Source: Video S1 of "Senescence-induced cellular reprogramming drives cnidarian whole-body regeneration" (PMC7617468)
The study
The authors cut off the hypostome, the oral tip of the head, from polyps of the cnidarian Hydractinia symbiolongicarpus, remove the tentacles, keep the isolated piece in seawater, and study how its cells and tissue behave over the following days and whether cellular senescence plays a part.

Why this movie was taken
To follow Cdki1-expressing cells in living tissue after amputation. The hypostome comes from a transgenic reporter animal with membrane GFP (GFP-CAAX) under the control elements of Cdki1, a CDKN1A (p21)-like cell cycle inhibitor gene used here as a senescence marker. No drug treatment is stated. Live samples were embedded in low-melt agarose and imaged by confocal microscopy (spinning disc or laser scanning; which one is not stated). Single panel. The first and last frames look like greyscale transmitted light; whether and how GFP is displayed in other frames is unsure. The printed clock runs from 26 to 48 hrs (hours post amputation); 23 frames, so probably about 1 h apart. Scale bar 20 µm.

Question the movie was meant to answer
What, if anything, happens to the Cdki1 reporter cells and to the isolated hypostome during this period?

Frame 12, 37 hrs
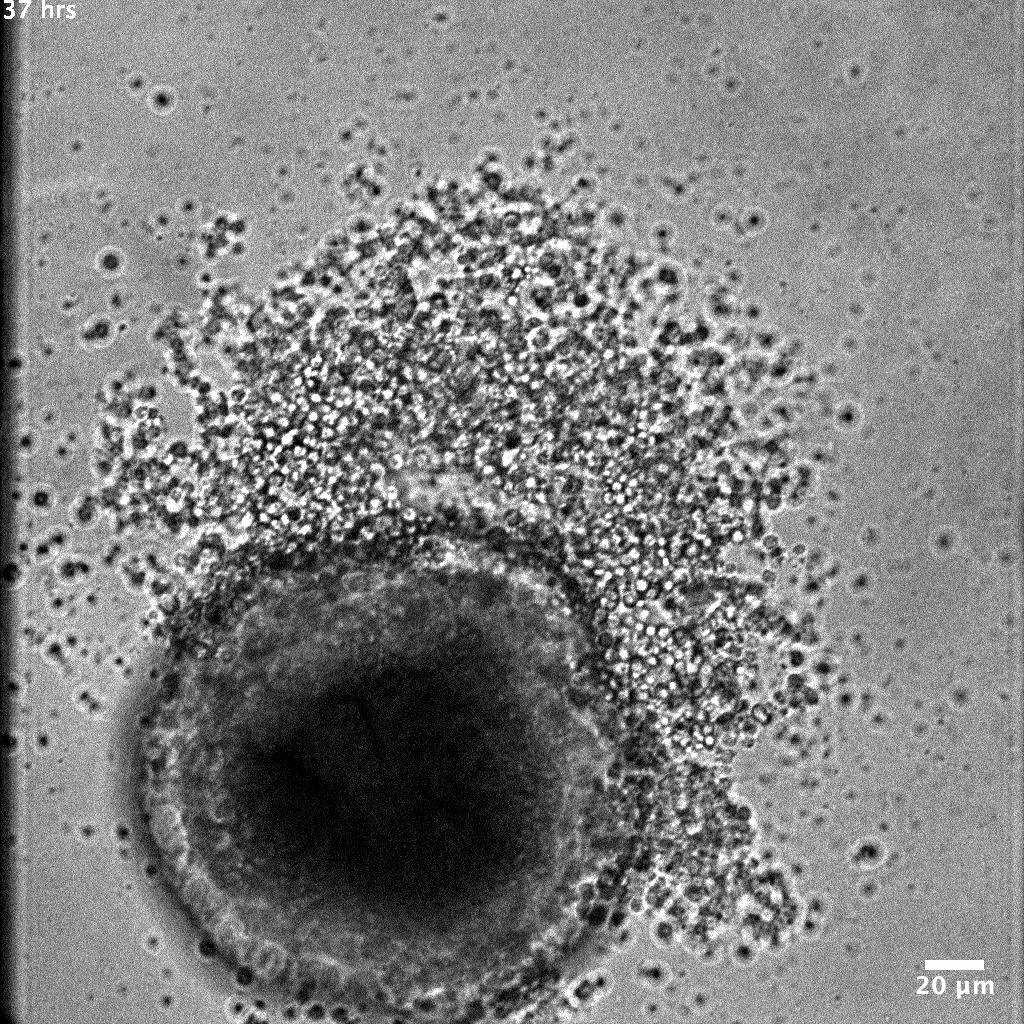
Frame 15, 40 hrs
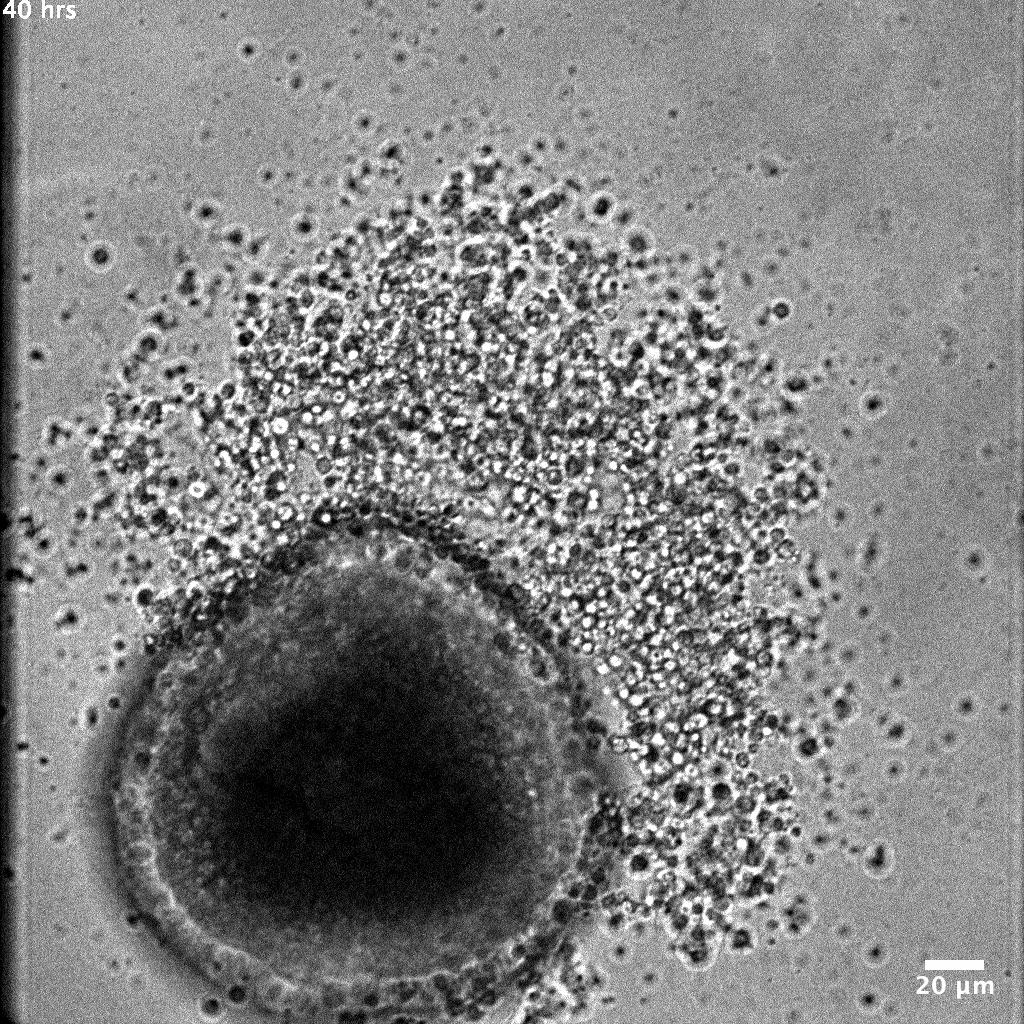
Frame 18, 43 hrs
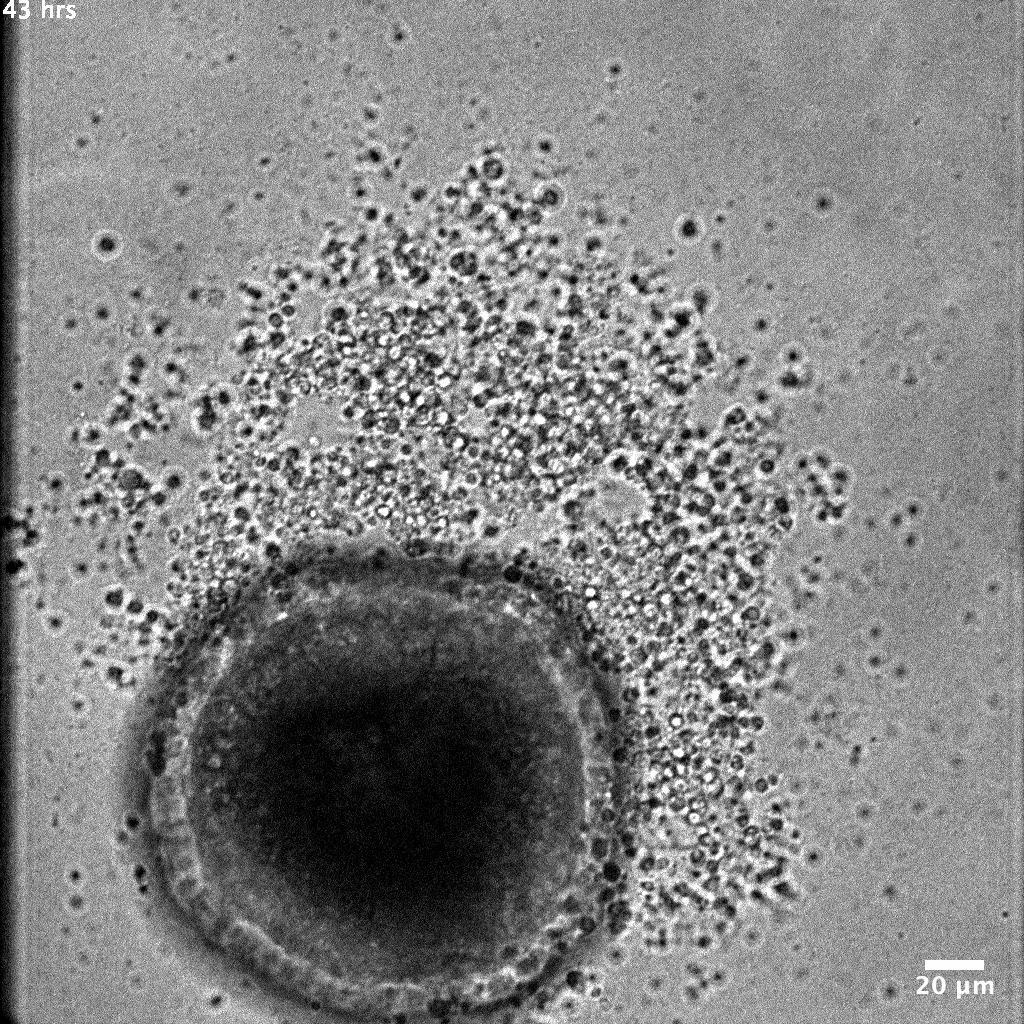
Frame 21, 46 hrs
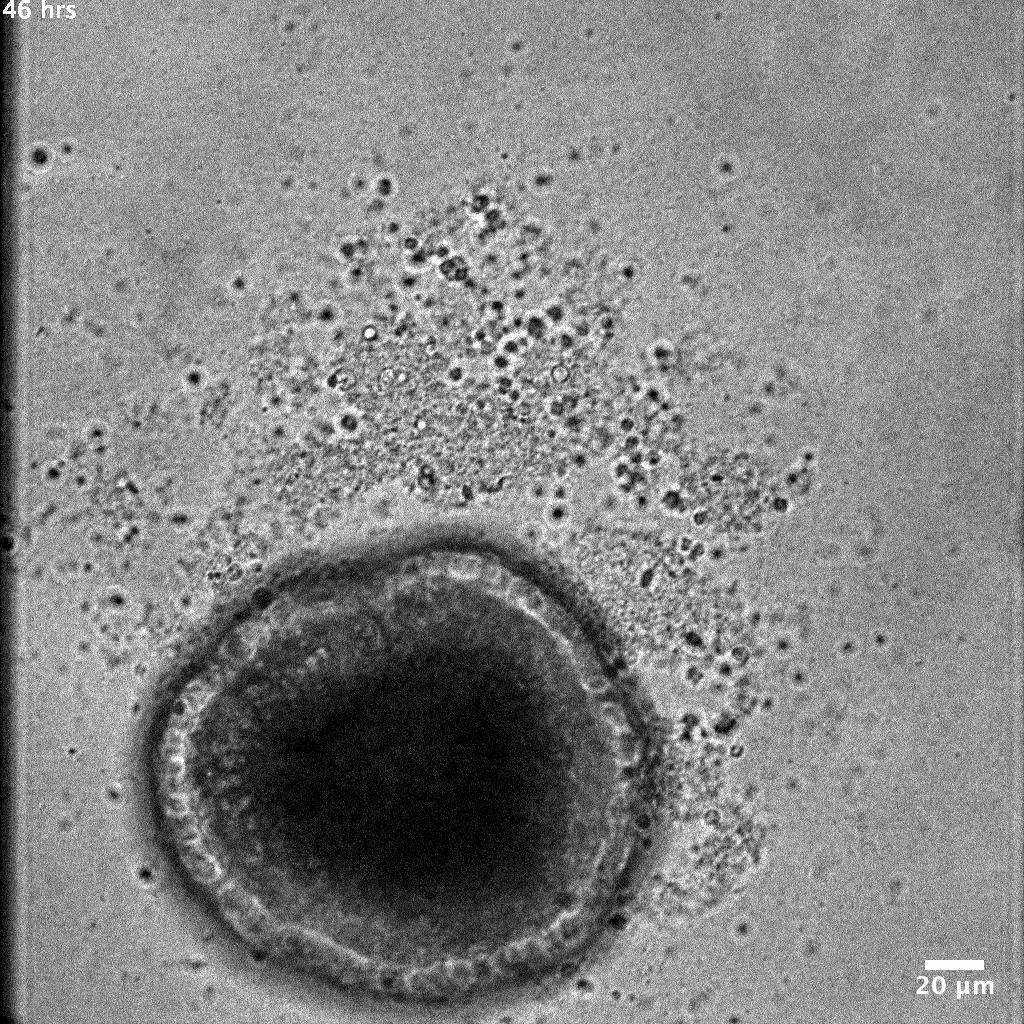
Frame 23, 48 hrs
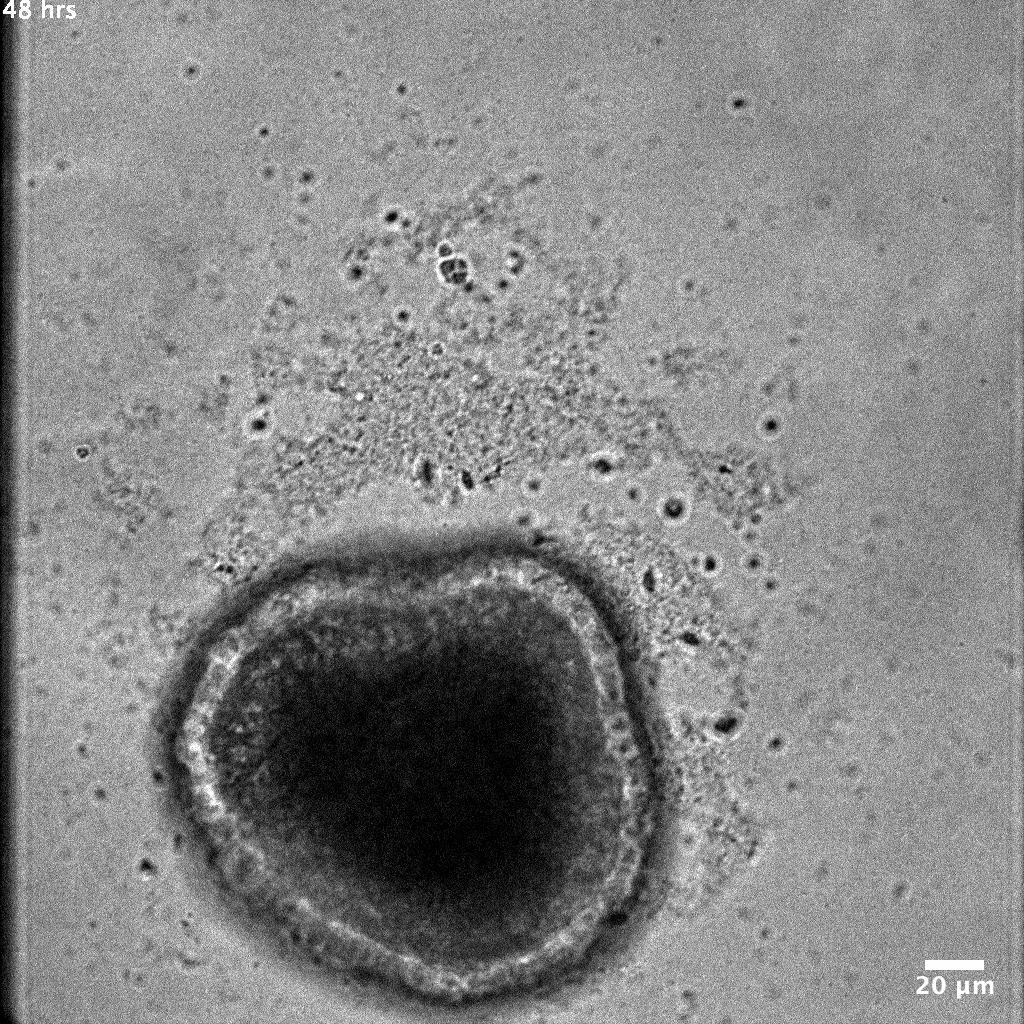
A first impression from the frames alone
Delayed, nearly synchronous breakdown of the released bodies, starting in inner and tissue-facing patches. Seen: round bodies largely keep their form from 33 to 43 h, then granular residue appears at 44 h in patches inside the pile and next to the tissue. Round bodies persist longer at the outer edge, and most are gone by 47-48 h. Inference: a long lag and then rapid spread suggests a triggered process. Candidates are enzymes released by lysing neighbours in crowded zones, something diffusing from the hypostome, microbial growth, or a shared death clock after detachment. The patchy start argues against a purely independent clock.

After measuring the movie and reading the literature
Expelled cells crumble together ten hours later
In one movie, small round bodies expelled by a regenerating fragment of a marine polyp keep their shape for about ten hours and then mostly crumble into granules over about four hours, with no clear overall spread outward from the tissue.

A hypostome cut from a Hydractinia polyp expels a pile of round bodies, about 4 µm across, between 32 and 33 h after amputation. The first reader saw the pile last for hours, then break down, and proposed a triggered process starting inside and beside the tissue. Everything below rests on one animal and one release. The tests that would decide the cause (death dyes, antibiotics, removal of the hypostome, a z-stack, faster frames) cannot be run on this file.

The lag and breakdown are real. Dark round bodies inside the pile fall from 379 at 38 h to 279 at 44 h and 44 at 48 h; the same detector finds only 5-6 before release. Contrast peaks at 36-41 h, slips from 42 h and falls steeply at 44-47 h while the background stays flat. Granular residue replaces bodies, with a few still sharp among it.

The stated spatial order is not confirmed. Granular patches do appear by the right flank at 44-45 h. Over the whole pile, however, loss time shows no dependence on tissue distance in any of 12 analysis settings, and the outer rim is earlier, not later, in all 12. Against my reading, interior tiles within 25 µm of the tissue go earlier at the 65% and 80% thresholds, though barely at 50%, and one of three bootstrap comparisons with the middle excludes zero. A weak early start facing the tissue is therefore possible. Neighbouring tiles share timing (Moran's I 0.26), but this fades within about four tiles. Thickness and dispersal could produce these patterns.

The triggered-process reading is thus not supported, though not excluded. Bodies that left together and then died with ordinary scatter would suffice (about 50%; inferred). Lysis of uncleared dying cells is a known process. Microbial breakdown is the main rival: no antibiotic was found in the Methods passages read, and clear voids open before the main loss, but no microbes are resolved. A ferroptotic wave at published speed would cross the pile between frames.

The paper uses the movie for expulsion only. Fig. 3F prints 38 and 48 h, the latter showing residue without comment. Figs 2, 4, S6-S9 show no expelled material; Fig. S5, which does concern this experiment, was unavailable. What remains new is a timing detail. Its practical use is a caution: by 48 h most expelled bodies have lost their form, so a later search for them would miss them.

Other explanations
1. Microbial or protist degradation (about 0.25). For: no antibiotic in the Methods passages searched; clear voids open from 39-41 h, before the main loss (2 of 2 voids examined); a lag then acceleration fits growth. Against: no bacterial lawn or moving grazer is resolved; 3 elongated objects about 6-7 by 3 µm at 48 h hardly move; voids may be rearrangement. Untested.

2. Contact- or enzyme-driven spread (about 0.1). For: Moran's I 0.26 between neighbours. In one setting family (24-px tiles, 50%) denser tiles are slightly earlier (partial rho -0.15, interval -0.26 to -0.04). Against: correlation gone by about 4 tiles; density effect absent at 65% and 80%, zero in a check (0.05) and opposite in a check (+0.27 to +0.29). A ferroptotic wave at 5.5 µm/min would cross the pile between hourly frames, so only slower spread could be seen here.

3. Factor from the hypostome (about 0.08). For: interior tiles facing the tissue are earlier at 65% and 80%. Against: no overall tissue gradient in 12 of 12 settings. A fast-mixing factor would leave no gradient and is not excluded.

4. Focus, settling or drifting away as main cause (about 0.07; likely contributor). Against: flat background, sharp bodies still at 48 h, residue in place. For: bright-centred bodies become dark-centred at 41-44 h, and rim bodies disperse. No z-stack.

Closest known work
NEAREST: PMC7617468 (source, opened): same event, and its 48 h panel shows the end state. Left as new: only the lag and breakdown timing, in one movie.

PMC8161178 (opened): uncleared apoptotic cells inevitably lyse by secondary necrosis. Same: delayed lysis of uncleared cells. Differs: a mammalian review; here no death marker.

PMC11639682 (opened): ferroptotic trigger waves at 5.5 µm/min. Same: collective lysis. Differs: travelling front there, none resolved here.

PMC7893170 (opened): dissociated Nematostella and coral cells survive 12-13 days in antibiotic-treated medium, with contamination a known problem. Differs: other species, rich medium. It suggests detachment alone need not kill cnidarian cells in hours.

PMC11947162 (abstract only): contact-dependent ferroptosis.

Searches 17, 18, 20, 26-28 and 30 found no paper on the fate of cells expelled by cnidarian polyps.

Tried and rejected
First intact/residue classification left out the crescent next to the tissue and called the sparse halo residue; at 45 h it gave the lowest intact fractions nearest tissue (0.30) and farthest from it (0.28). Replaced by areas intact at 41-43 h outside the moving tissue. Single-body tracking was not feasible: hourly frames correlate only 0.13-0.33. Residue fixity by correlation was inconclusive. Moving grazers were looked for and not supported. A check dropped 13 uncrossed tiles; a check includes them and the whole-pile result holds.

